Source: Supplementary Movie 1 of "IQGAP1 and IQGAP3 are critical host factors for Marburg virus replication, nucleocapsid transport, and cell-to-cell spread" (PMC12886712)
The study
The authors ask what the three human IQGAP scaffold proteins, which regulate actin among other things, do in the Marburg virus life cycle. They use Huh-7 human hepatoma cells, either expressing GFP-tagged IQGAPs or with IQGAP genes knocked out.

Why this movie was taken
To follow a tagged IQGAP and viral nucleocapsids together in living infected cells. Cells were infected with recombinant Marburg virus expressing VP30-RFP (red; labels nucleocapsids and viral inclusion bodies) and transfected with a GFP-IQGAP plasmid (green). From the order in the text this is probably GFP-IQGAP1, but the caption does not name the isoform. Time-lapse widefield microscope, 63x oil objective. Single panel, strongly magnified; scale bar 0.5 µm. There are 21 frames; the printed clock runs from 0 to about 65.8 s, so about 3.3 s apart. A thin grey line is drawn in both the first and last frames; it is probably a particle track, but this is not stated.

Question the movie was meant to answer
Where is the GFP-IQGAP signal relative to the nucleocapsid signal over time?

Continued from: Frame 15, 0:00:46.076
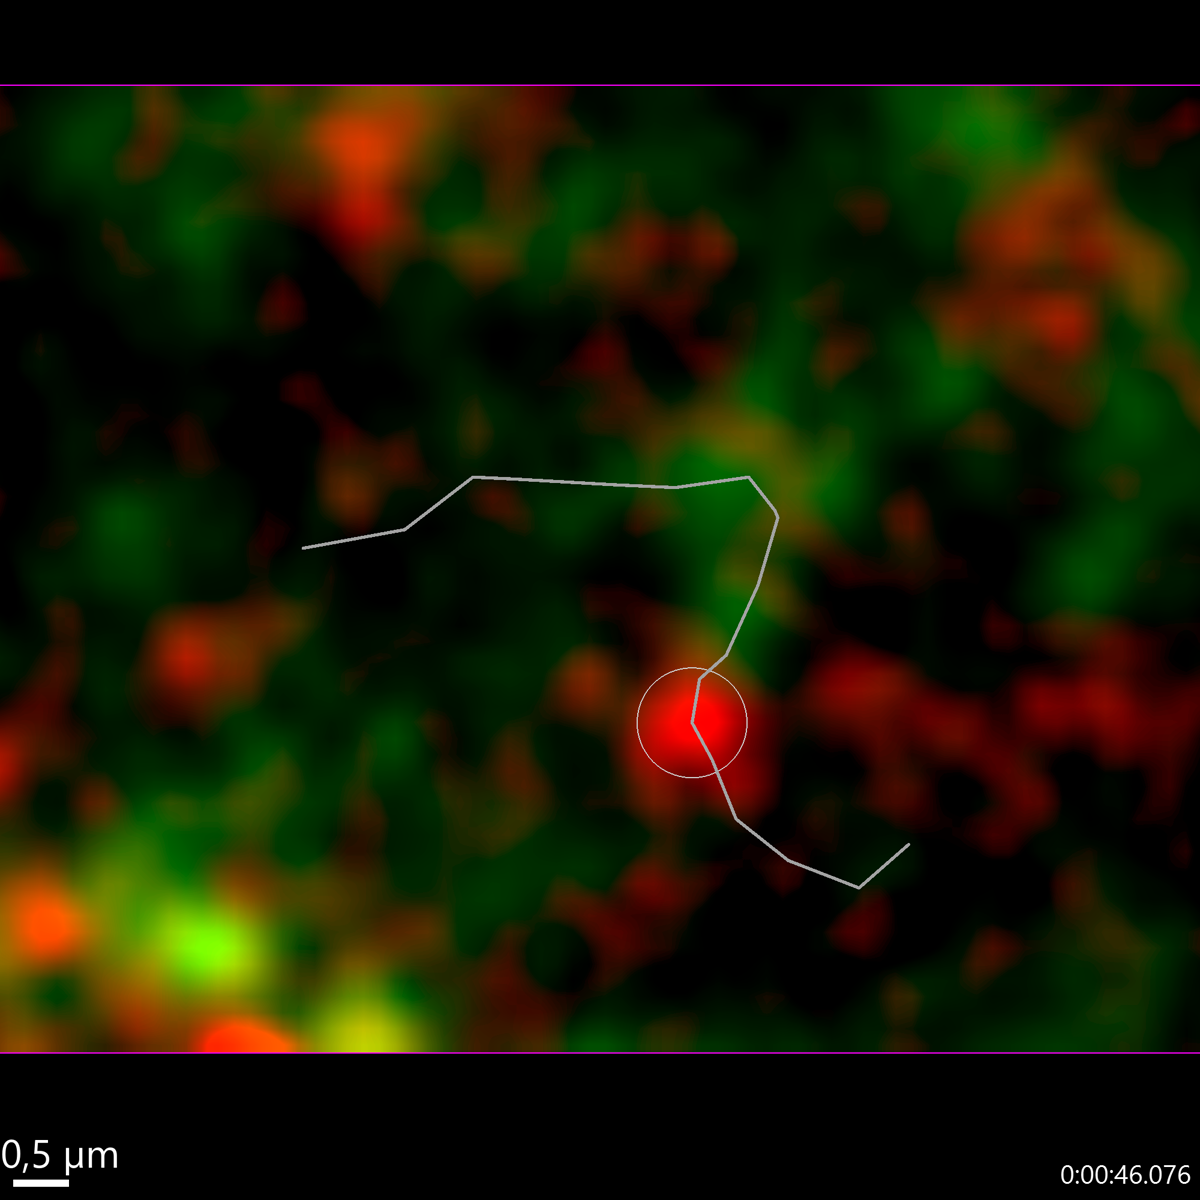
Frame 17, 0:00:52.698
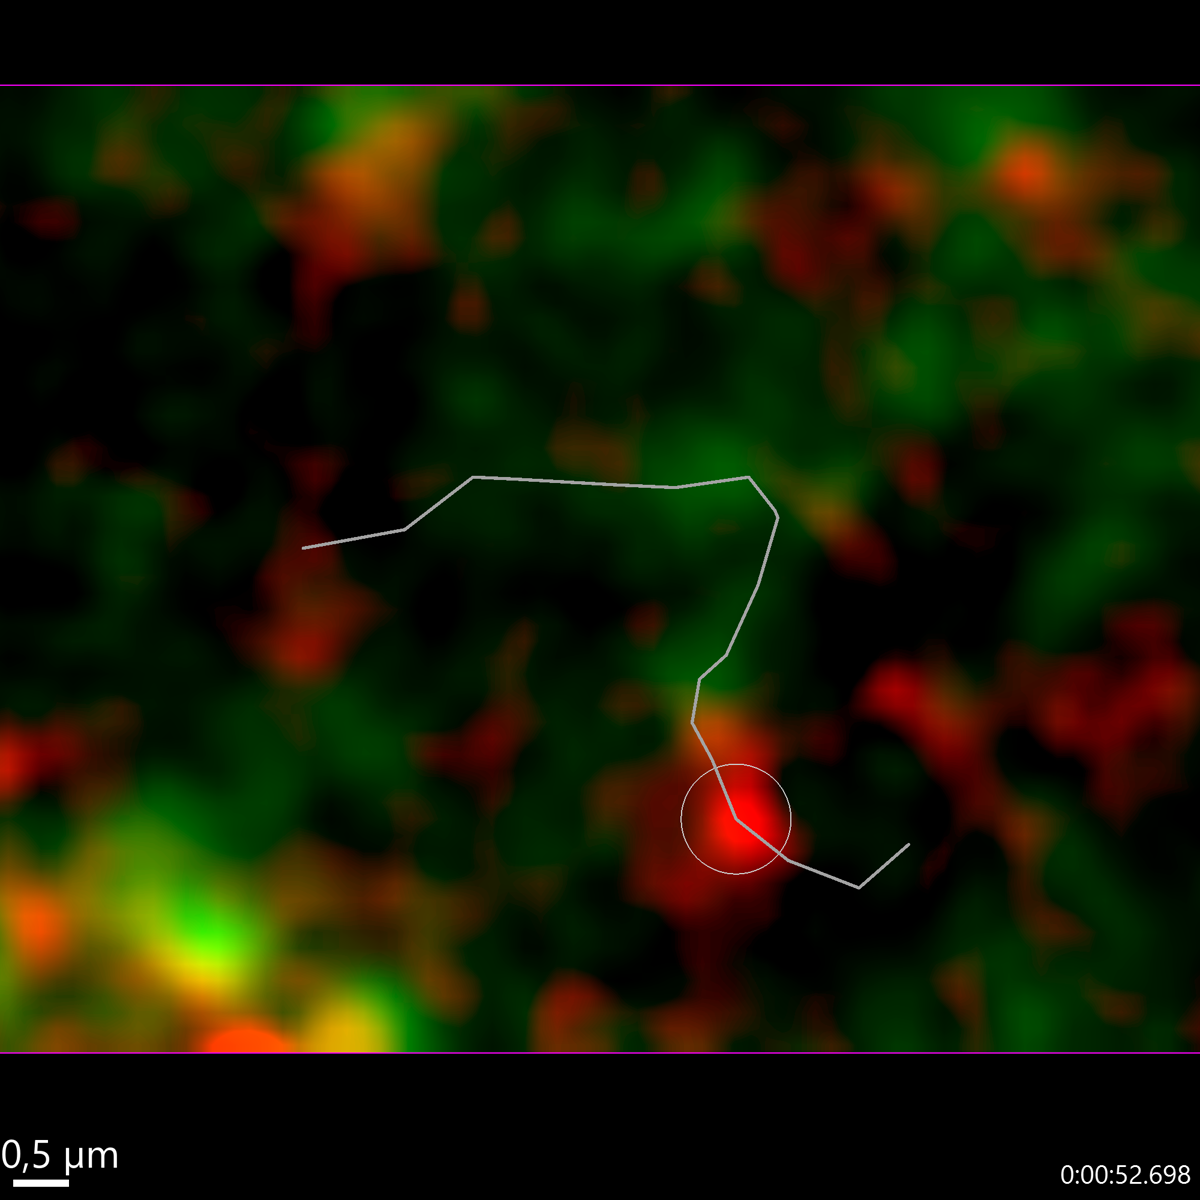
The probable nucleocapsid keeps moving and bends gradually onto a new heading, covering about 1 µm in 6.6 s: first about 0.4 µm (0.11 µm/s), then 0.6 µm (0.17 µm/s). It has sped up modestly, and the smooth curve suits a push that is slightly off-axis, as from an asymmetric actin tail, though following a curved actin bundle would also do.

Midway, VP30 signal stretches over about 2 µm, too long for one nucleocapsid, before a compact bright body reappears with VP30 trailing on the path and a dim haze beside it. Several nucleocapsids probably overlap here, so identity remains uncertain.

GFP-IQGAP again lies behind, and its strongest part advances about 0.5 µm along the path as the nucleocapsid steps forward 0.6 µm, staying roughly 1.2 µm behind. Scaffold nearer the turn fades further. Weak scaffold mixed with VP30 bridges the gap, and the leading side is nearly free of scaffold. A band that follows at a steady distance and keeps to the curve is hard to explain by stationary cytoplasmic patches and fits a tail that renews at its front and fades at its back.

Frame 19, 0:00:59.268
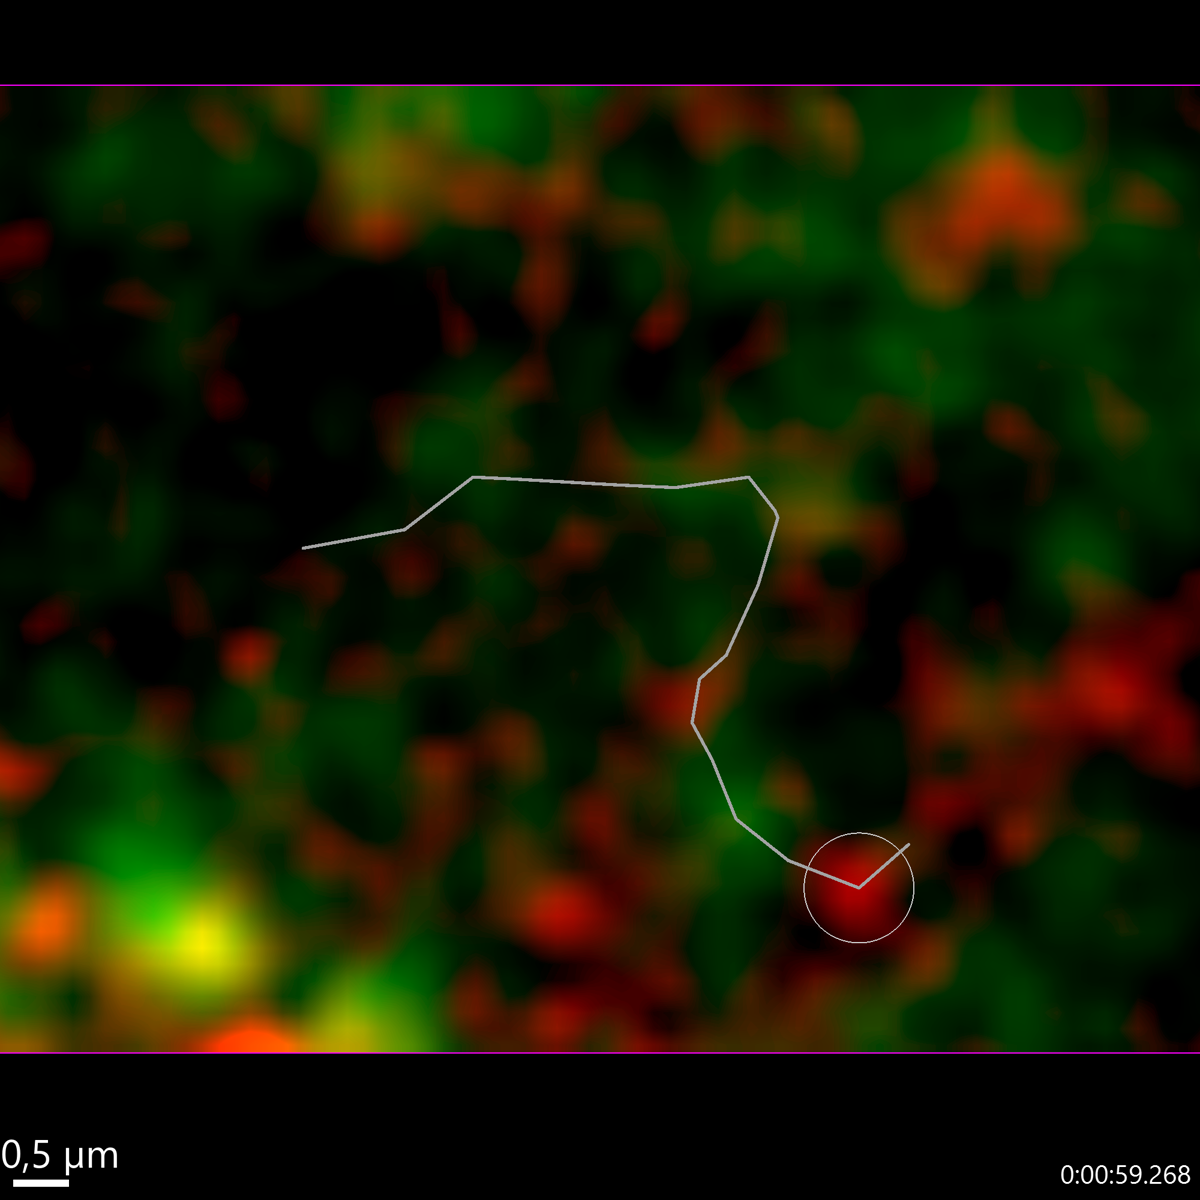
The probable nucleocapsid keeps a steadier push, covering about 1.3 µm in 6.6 s (roughly 0.18, then 0.21 µm/s) while its heading keeps bending the same way. Such sustained one-sided curving fits an off-axis actin push, though a curved track remains possible.

Its VP30 signal dims abruptly to about half and stretches across the path, then becomes compact again but less bright than before. At the same time a separate VP30 spot shows on the path behind, close to where the stationary one had been before the nucleocapsid arrived. The mover has therefore probably passed this body and left it behind, which would explain the loss of brightness; tilt or focus could contribute.

GFP-IQGAP is again behind, and its strongest local patch now lies where the VP30 body sat 6.6 s earlier, about 1.2 µm back, a spot that then showed little scaffold. A weaker extension reaches toward the nucleocapsid's trailing edge, while scaffold nearer the turn has faded. Scaffold thus appears at each point only after the nucleocapsid has passed, as on a renewing tail. The signal is faint and actin is unlabelled, so the filaments themselves are inferred.

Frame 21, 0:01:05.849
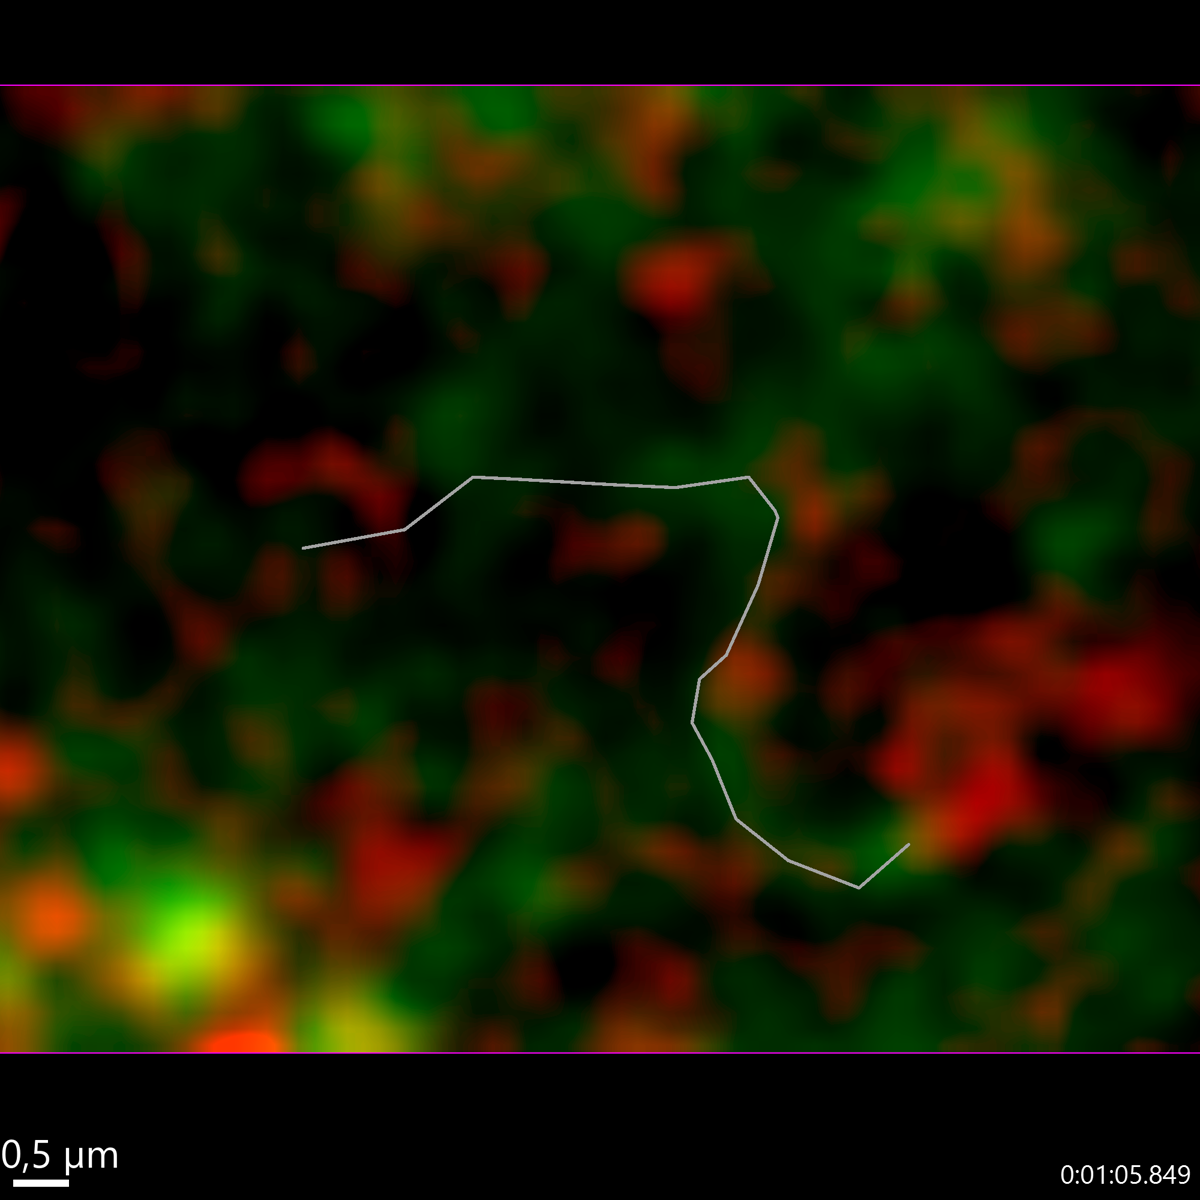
The probable nucleocapsid bends more sharply in the same direction and moves another 0.6 µm in 3.3 s (0.18 µm/s) toward a VP30-rich area, where its track ends. Propulsion was therefore sustained: about 9.5 µm over roughly 56 s averages 0.17 µm/s, pauses included. In the last frame no separate body can be followed; strong VP30 signal extends over more than 1 µm just ahead of the track's end. The nucleocapsid may have run in among neighbouring ones or left focus, so the end of tracking is not evidence that it stopped or budded.

GFP-IQGAP first borders the trailing side, with slight overlap, then forms a short band along the last path segment, touching the rear edge of that VP30 signal. The scaffold has again advanced behind VP30 and now reaches the last tracked position, while a faint remnant still outlines the route back to the sharp turn. IQGAP therefore lies on what the nucleocapsid leaves behind, most probably its actin tail, and does not coat the whole particle. Without labelled actin, and from one clear track, direct binding and a role in propulsion remain unproven.

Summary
Marburg virus nucleocapsids carry VP30. Other work shows that they leave inclusion bodies and move through the cytoplasm by actin polymerisation, not along microtubules (PMC6923871). Here, a probable nucleocapsid covered about 9.5 µm between 6.6 and 62.6 s, averaging 0.17 µm/s, in keeping with actin propulsion, though actin is unlabelled. It ran nearly straight at 0.1–0.28 µm/s, slowed and nearly stopped at about 30–33 s, where a second moving VP30 body met it, then turned roughly at right angles by 36.2 s. It next passed over a stationary VP30 spot and from about 46 s curved steadily one way until its track ended beside other VP30 signal. Its fate is unknown, and these encounters make its identity uncertain from about 26 s. GFP-IQGAP formed a comet-like trail about 2 µm long behind it, faint from about 10 s and clear from about 23 s to the end, brightest at the turn at 36–39 s. Older parts stayed in place and faded while new scaffold appeared further along. The largest VP30 body, scaffold-poor, loosened into dimmer patches from about 20 s.

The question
GFP-IQGAP lies behind the moving nucleocapsid, along the path it has just taken, and does not coat it. From 9.9 s on, scaffold behind it exceeds the cytoplasmic mean in every tracked frame, and the last band reaches the track's end at 65.8 s. Averaged over the track, scaffold behind is about three times that ahead; the same path shape laid elsewhere in this field gave no comparable rear excess in 500 placements. Each point on the route gains scaffold only after VP30 has passed, peaks about 5–10 s later, then loses half of the gain in roughly 10 s. Such persistence is too long for a delay between the two channels. Early on, and near the turn, some scaffold was already present. The movie thus answers where the scaffold is, and agrees with earlier images of IQGAP1 comet tails behind Marburg nucleocapsids (PMC4199773). It is one clear track and shows neither binding nor function.

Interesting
First, scaffold peaks about 1 µm behind the nucleocapsid, not at its surface. IQGAP may bind filaments after they form and leave as they disassemble; speed multiplied by the fading time gives about the trail length seen. An activator acting at the virus surface should peak nearer to it. Confidence is moderate. Imaging actin and an Arp2/3 subunit with IQGAP, photobleaching the trail and inhibiting Arp2/3 would test this.

Second, the brightest scaffold builds up during the pause and sharp turn. Filaments may pile up behind a stalled nucleocapsid, two tails may meet where the VP30 bodies converge, or IQGAP may help redirect the push. In Ebola virus, actin pulses appear to accompany direction changes (PMC7407605). Confidence is low: one event. Correlating rear signal with speed and turning angle across many tracks, and comparing turns in IQGAP-knockout cells, would separate these.

Third, not every VP30 body recruits scaffold alike. The second mover travels 2.9 µm at a similar speed with only background-level scaffold behind it, the largest body holds little, and a strong GFP-IQGAP patch persists beside slow-moving clusters throughout. Earlier work found IQGAP1 in inclusions (PMC4199773), so focus, IQGAP isoform or the body's nature could matter. The persistent patch may be an actin-rich site or an overexpression aggregate. Staining endogenous IQGAP with actin and membrane markers would help.

